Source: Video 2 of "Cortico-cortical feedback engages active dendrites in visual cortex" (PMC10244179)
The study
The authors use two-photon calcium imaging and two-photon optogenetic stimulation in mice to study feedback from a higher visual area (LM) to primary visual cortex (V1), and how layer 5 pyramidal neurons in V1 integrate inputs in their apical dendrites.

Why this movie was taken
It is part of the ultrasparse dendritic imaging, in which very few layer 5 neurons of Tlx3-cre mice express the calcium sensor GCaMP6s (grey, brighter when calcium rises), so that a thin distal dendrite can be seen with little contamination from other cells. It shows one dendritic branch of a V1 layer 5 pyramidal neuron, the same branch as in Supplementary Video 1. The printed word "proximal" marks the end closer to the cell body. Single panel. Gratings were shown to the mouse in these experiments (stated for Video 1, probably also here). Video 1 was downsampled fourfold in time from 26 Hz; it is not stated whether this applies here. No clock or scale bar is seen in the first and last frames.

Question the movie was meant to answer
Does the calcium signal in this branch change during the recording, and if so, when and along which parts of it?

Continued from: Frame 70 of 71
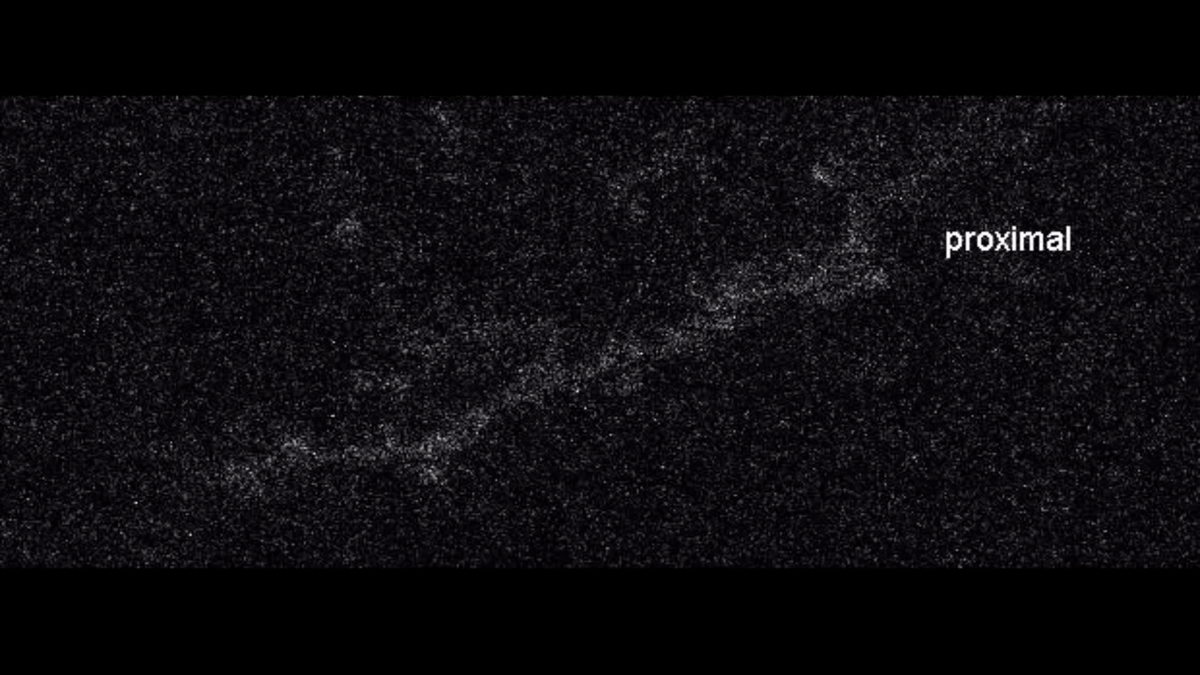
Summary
A layer 5 pyramidal neuron receives feedback on its distal apical dendrites. In other work, coincident synaptic input there opens NMDA receptors and can trigger dendritic spikes, while somatic spikes can travel back; both load the branch with calcium. Pumps and exchangers then clear it, more slowly as reported by GCaMP6s.

Here the shaft stayed dim through frame 20, although one long-necked spine near the proximal end brightened alone around frames 5 to 7, to about two and a half times its starting level. In frame 21 GCaMP6s doubled at the bend and the distal swelling, and by frames 23 and 24 the shaft, spines and tip had all risen, about fourfold overall. The signal then fell steadily from frame 25, was halfway down by about frame 31, and was near its early level after frame 52. If fourfold downsampling applies, as the pace suggests, each frame is about 0.15 s: the rise came near 3.2 s, took about half a second, and half of it was gone about a second after the peak. Movement in depth altered sharpness and brightness throughout, most at the proximal end. No second branch-wide event was visible.

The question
Yes, calcium very probably changes. It rises once, in frames 21 to 24, along the whole visible branch, including spines and tip, then declines over several seconds. Refocusing inflates the proximal part of the rise, but the distal shaft had stayed in focus and rose about four- to sixfold, so focus cannot explain the event. Supplementary Video 1 shows the contrast in the same branch: there a local event raised the bend strongly while the shaft near the proximal turn stayed almost flat, so this field can resolve a local event, and this one was not local. The bend and swelling led by about one frame, and the bend also fell faster than the proximal turn. That leans toward a distal start, but focus and channel density could contribute, and the movie does not settle whether a dendritic or backpropagating spike drove the event. The long-necked spine at frames 5 to 7 is the best candidate for isolated synaptic input; later changes in single heads remain ambiguous.

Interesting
The event appears at the bend before the rest of the branch, and in Video 1 the bend is where the local event was strongest. The bend may be a site where clustered inputs start dendritic spikes that sometimes stay local and sometimes spread. Confidence is low, from one event of each kind. Faster imaging of soma and branch together, with NMDA receptors or voltage-gated calcium channels blocked locally, could test it. In awake V1, most layer 5 tuft transients were shared widely and only a few percent were branch-specific [PMC6974354].

Tissue movement and the calcium rise partly coincide. The mouse may have moved or become aroused, which could shift the brain and also excite the dendrite. Confidence is low, because movement recurs throughout. Recording running and pupil size, with a calcium-independent red marker in the same neuron, would test it.

Several spine heads fade more slowly than the shaft, notably on the long proximal protrusion and beside the shaft just distal to the proximal turn. Thin necks could retain calcium there, or their synapses could be active separately. Confidence is low, since their brightness changes with focus. Fast volumetric imaging with a red marker, plus glutamate imaging at those spines, would distinguish these.

